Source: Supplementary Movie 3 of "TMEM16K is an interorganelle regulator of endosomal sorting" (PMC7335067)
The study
The authors ask what TMEM16K, a lipid scramblase of the endoplasmic reticulum (ER) that is mutated in the spinocerebellar ataxia SCAR10, does in cells. They use knockout mice and their cells, proximity labelling and imaging of cultured cells.

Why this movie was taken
To give a dynamic view of TMEM16K together with endosomes. It is a single panel, an overlay of three channels from live spinning disk confocal imaging of cultured cells expressing tagged proteins; no knockout or drug is mentioned. Magenta: TMEM16K-V5-mNeonGreen, in the ER. Yellow: tdTomato-Rab7, a late endosome marker. Cyan: EGF-Alexa647, a fluorescent ligand that cells take up into endosomes, given in a 45 min pulse-chase. The movie description says COS-7 cells, while the legend of the matching figure says U-2OS, so the cell line is unsure. There are 20 frames of 512 by 512 pixels; the frame interval is not stated, and no clock or scale bar is visible in the frames seen.

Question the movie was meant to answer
How are the three labels arranged relative to one another, and does this change over time?

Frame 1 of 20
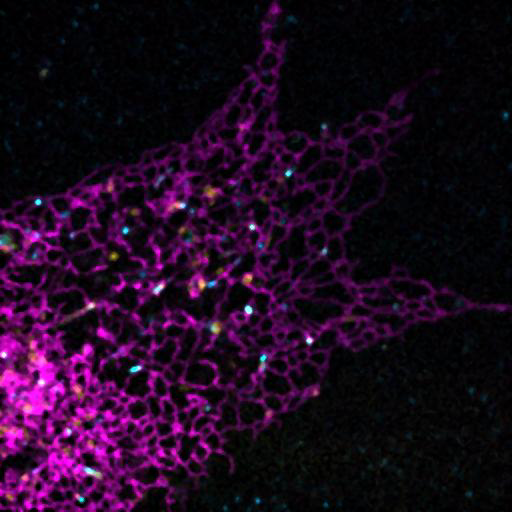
TMEM16K sits in the membrane of the ER, a single continuous network of sheets and tubules that spreads through the cell along microtubules. In the flat outer cytoplasm it outlines thin tubules joined at three-way junctions into polygons, reaching into the cell's pointed protrusions. Toward the cell centre the signal becomes dense, probably because the cell is thicker there and its ER more crowded.

Through this mesh runs the endocytic pathway. EGF binds its receptor, is internalised, and passes from early endosomes to Rab7-bearing late endosomes on the way to lysosomes. In other cells, ER tubules contact endosomes and help govern their positioning, fission and lipid exchange; a scramblase, which moves lipids between bilayer leaflets, could plausibly act near such sites.

After the 45 min pulse-chase, EGF is in discrete puncta. Some carry Rab7, but many show little, so cargo seems to be spread across stages of maturation. Many EGF and Rab7 puncta lie on or beside TMEM16K-labelled tubules, and one Rab7 structure trails a straight tail, either a membrane tubule or a blur of fast transport. In such a dense mesh some proximity is expected by chance, so the test is whether ER and endosomes stay together as they move.

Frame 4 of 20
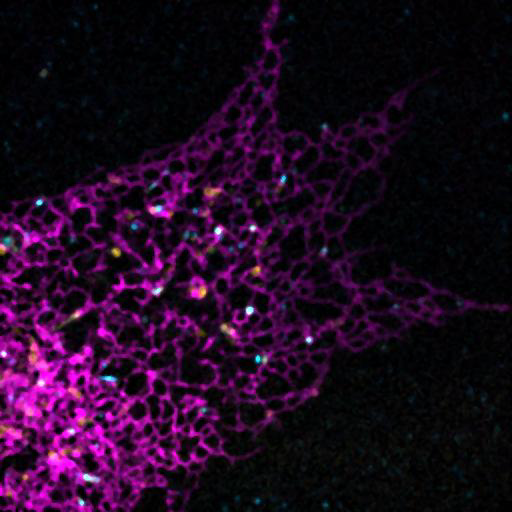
The ER keeps remodelling while endosomes alternate between pausing and travelling. TMEM16K-labelled tubules shift their junctions and reshape polygons, and one new tubule extends outward at the lower cell margin, probably drawn along a microtubule by a motor or a growing tip.

The tailed Rab7 structure slides toward the cell centre along the line of its own tail, which points the way it travels and shortens slightly. The tail is more than twice as long as the head's largest step between frames, which favours a true membrane tubule over the transport blur I left open; dynein could be pulling the tubule with its parent endosome behind it.

Some ER–endosome associations survive this motion: a Rab7 spot remains against a small TMEM16K ring, as if ER curls around a late endosome. An EGF punctum beside that ring appears to leave within a frame and move away stepwise, while an EGF-rich, Rab7-poor carrier elsewhere pauses, then jumps toward the cell centre. Several other EGF puncta barely move. Contact therefore looks selective and variable in duration, though tethering itself is not resolved.

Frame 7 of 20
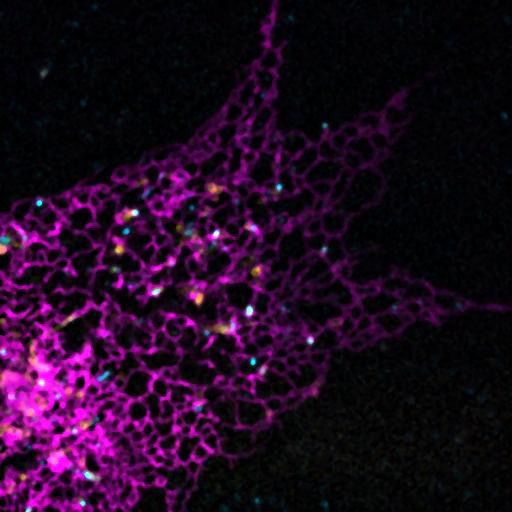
The ER network rearranges around endosomes that move on their own schedules, so contact can outlast a change in ER shape. The TMEM16K ring beside the Rab7 spot loses its closed outline, yet the spot keeps ER against one side; whether a tether holds it there is not resolved. Farther in, one round ER polygon persists while its neighbours stretch and reshape.

An EGF punctum and a Rab7 structure near the upper cell edge slide inward side by side, overlapping in one frame and lying end to end in the next. They have travelled this way since the first frames, so they are probably two domains of one endosome or two that are attached, not a fresh meeting. By contrast, the EGF-rich, Rab7-poor carrier I saw jump now pauses at the edge of the dense ER, swivelling as if held loosely. The tailed Rab7 structure creeps farther inward along its line, past the ER tubule that borders it.

Another Rab7 structure has a small punctum beside it, then stretches toward that side. This could be tubulation, but neither fission nor fusion is shown.

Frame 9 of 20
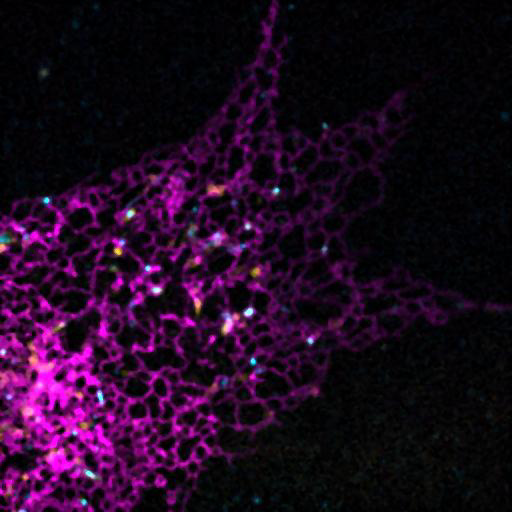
Late endosomes here change shape reversibly and meet EGF-carrying compartments, while the ER keeps remodelling around them. The stretched Rab7 structure rounds up within one frame, with EGF and Rab7 briefly coinciding, then elongates along a different axis, with EGF toward one end and Rab7 toward the other. Its stretch was thus not a committed step to fission; competing motors could be pulling it, or two apposed vesicles could be rotating. The Rab7 spot that sat against the TMEM16K ring now tapers inward, away from the ER that still caps its other side.

An EGF punctum closes stepwise on a nearly stationary Rab7 spot until they abut. Docking or simple superposition could explain this; fusion is not resolved. The EGF and Rab7 signals travelling together near the upper cell edge overlap again, but they have done so before and come apart, so this overlap is no sign of cargo delivery.

At the dense ER, the EGF-rich carrier nearly vanishes, then a similar one appears slightly farther in, probably the same carrier after leaving focus. The tailed Rab7 structure slides on toward the dense ER as its tail shortens.

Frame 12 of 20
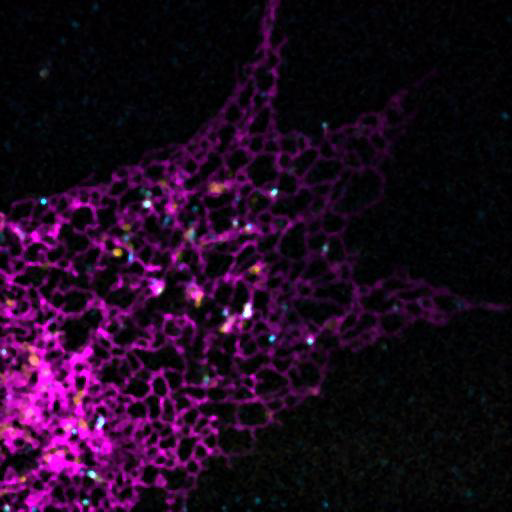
Individual endosomes now separate into two behaviours: some leave their ER partner while others keep it as the mesh remodels. An EGF punctum abutting a short, bright TMEM16K segment parts from it, and the segment stays behind, so ER and cargo were not moving as one unit. By contrast, TMEM16K gathers against a nearby EGF-bearing compartment and remains there, and the tapered Rab7 structure keeps its ER cap. Tethering or local crowding of tubules could explain both pairs.

A bright EGF-rich endosome that had stayed in place since the start now reaches toward the Rab7 structure beside it, elongating for one frame and then swinging upright. The Rab7 signal on it roughly doubles, so a Rab7 compartment has probably docked there; fusion is not resolved.

Transport stays intermittent. A peripheral EGF carrier jumps outward in one frame, then pauses, probably a short kinesin-driven run; the carrier beside the dense ER creeps along its flank while swivelling.

The stationary Rab7 spot approached earlier remains EGF-poor as its neighbour draws away and dims, which weakens cargo delivery there. The tailed Rab7 structure reaches the dense ER, shortens and fades to a trace, perhaps leaving focus.

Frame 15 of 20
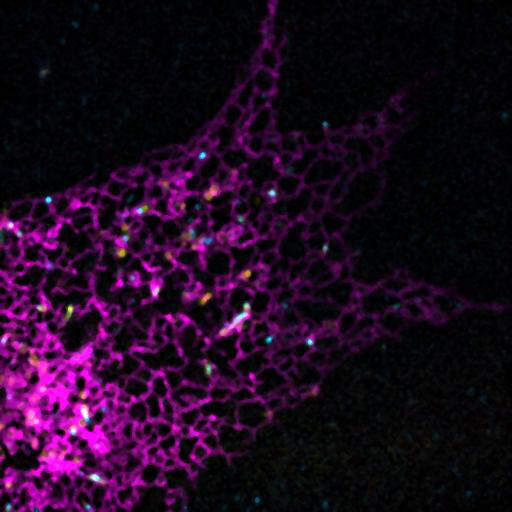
The bright EGF-rich endosome and the Rab7 structure beside it, until now separate, line up as one straight rod. Rab7 runs along its whole length, while EGF is concentrated toward the outer end. The rod lasts three frames, so a membrane tubule pulled along a microtubule, or two endosomes aligned on the same track, fits better than a brief transport blur. TMEM16K overlaps much of it, and an ER branch joins it partway along. Fusion remains unresolved.

The tapered Rab7 structure, the one that began against the TMEM16K ring, elongates, separates from its TMEM16K cap and then turns, while the cap weakens; even an association held since the first frame was therefore reversible. The nearby EGF-bearing compartment still keeps TMEM16K against it, so endosomes in the same region differ in how long they hold ER.

Beside the gap in the ER where the tailed Rab7 structure faded, a bright, EGF-poor Rab7 rod appears farther out, perhaps the same structure returned to focus and moving back, or another late endosome.

Another EGF carrier takes two similar steps outward toward the upper cell edge, probably driven by kinesin, while the round Rab7 spot barely moves. Motor engagement thus seems to be set endosome by endosome.

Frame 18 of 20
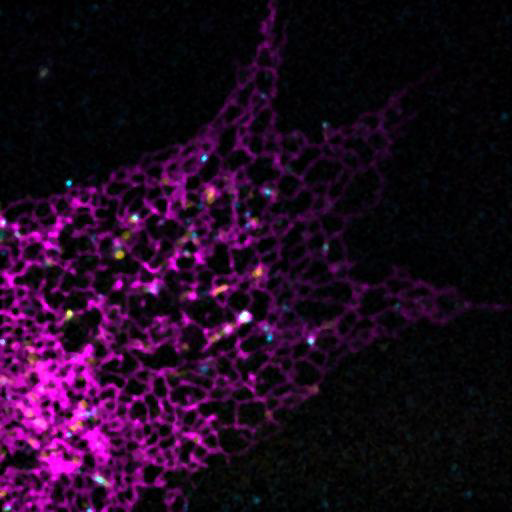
The rod now begins to come apart. EGF withdraws into the outer part and rounds up into a compact body, while Rab7 stays on that body and also on a beaded inner piece in line with it. EGF is already scarce between them when the interval opens; Rab7 bridges them for longer, then thins at the same place. A tubule narrowing toward fission would look like this, but so would two endosomes sliding apart on one track. At the start, the ER branch still meets the rod close to this thinning point. In other cells, ER tubules touch late endosomes where a Rab7-positive compartment buds off and EGF stays with the parent (PMC4917889), which fits this arrangement without proving it. TMEM16K in endosomal membrane cannot be excluded at this resolution.

The formerly tapered Rab7 structure swings round, then moves outward, leaving its weakened ER cap behind. The nearby EGF compartment dims while TMEM16K remains, so the ER there does not depend on a bright cargo signal.

The outward-bound EGF carrier makes no further headway and hovers just inside the cell edge, perhaps where its track ends. Beside the immobile Rab7 spot, an EGF punctum draws close and then fades without the spot gaining EGF, again arguing against delivery.

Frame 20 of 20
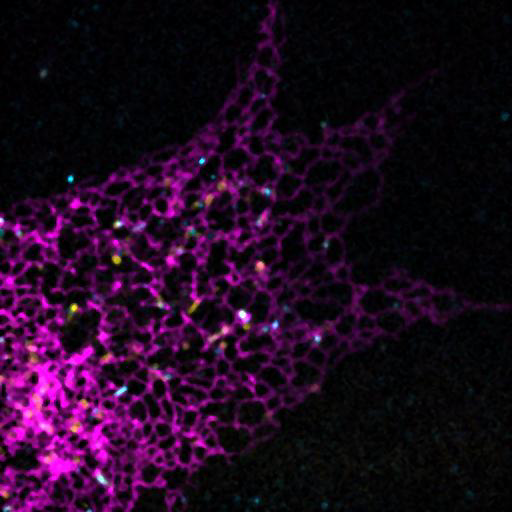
The EGF–Rab7 rod completes its separation. The thinned Rab7 bridge disappears, leaving a gap between the compact body, which holds most of the EGF together with Rab7, and a beaded Rab7 piece with little EGF on its inner side; a small Rab7 spot also sits apart beside the body. Fission of a membrane tubule, with cargo kept in the parent, or two endosomes that had shared a track and now part, would both look like this. In other cells most endosomal tubules break where they cross ER (PMC5412567). Here TMEM16K overlaps both pieces, and an ER branch met the rod near this point earlier, but no tubule can be seen constricting it.

Motors probably keep drawing other endosomes along microtubules. An elongated EGF carrier appears at the edge of the dense ER and advances outward along its long axis. The Rab7 structure that had left its ER cap and moved outward seems to reverse, heading inward and thinning as it loses much of its TMEM16K overlap. The round Rab7 spot hardly moves and remains EGF-poor.

Across the movie, TMEM16K remains a continuous but remodelling ER network, and its associations with endosomes range from brief to lasting. This fits dynamic contact sites, but does not show tethering or lipid scrambling.

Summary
TMEM16K marks a continuous ER network through which endosomes carry EGF and Rab7, stopping and starting independently, probably under microtubule motors. Times are frame numbers because the interval is unknown. At frame 1, EGF puncta differ in Rab7 content, as expected if cargo is spread across stages of maturation, and many lie on or beside ER tubules. A tailed Rab7 structure slides steadily inward along its own tail and fades at the dense ER by frame 12. One Rab7 spot keeps ER against it while its TMEM16K ring opens (by frame 7) and through frame 13, then leaves that ER at frame 14. A bright EGF-rich endosome and a neighbouring Rab7 structure, in contact from about frame 10, form a rod (frames 13–15); it thins from frame 16 and is apart by frame 20. A round Rab7 spot stays nearly still and EGF-poor throughout. In other cells, ER contacts influence endosome position and fission (PMC4917889); here the associations are variable and reversible, while the ER network stays continuous as it remodels.

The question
The movie answers this partly. The arrangement is clear: TMEM16K forms the ER mesh, whereas Rab7 and EGF occupy discrete endosomes within it, only some carrying both. Outside the densest ER, about three quarters of EGF puncta and four fifths of Rab7 puncta lie at or next to an ER tubule, against about half when the same positions are shifted a short way, so the proximity exceeds chance. The arrangement does change: tubules reshape, endosomes move, and pairs with ER range from brief to lasting (frames 7, 12 and 14), while the EGF–Rab7 rod overlaps TMEM16K and then separates (frames 16–20). What remains unsettled is whether proximity means true contact: resolution cannot exclude some TMEM16K in endosomal membrane or signal overlap between channels, and there is no control condition or time scale. TMEM16K's function is not tested.

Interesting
In the rod, Rab7 runs throughout while EGF gathers at the outer end, and the two ends then part near a point where an ER branch had met the rod (frames 13–20). In other cells, EGF is kept in the parent late endosome while a smaller Rab7-positive compartment buds off at an ER contact (PMC4917889); this could be such sorting, or two endosomes parting on one track. I am sure of the separation, not the mechanism. Faster super-resolution imaging with an endosomal membrane dye and a microtubule label would distinguish them.

The round Rab7 spot stays EGF-poor despite neighbouring EGF puncta (frames 7–20). It may be a lysosome-like compartment not competent to fuse, or simply not yet reached by cargo. Confidence is moderate. LAMP1, a pH probe and a longer chase would test this.

A large ER polygon near the outer margin keeps its outline from frame 1 to 20, while inner polygons reshape, and the outer mesh around it changes less than an inner region. Outer tubules may be anchored by stable microtubules or adhesions, or may meet less organelle traffic. I am fairly sure of this example, less of a general rule. Measuring junction lifetimes alongside acetylated-tubulin or paxillin labelling would test it.

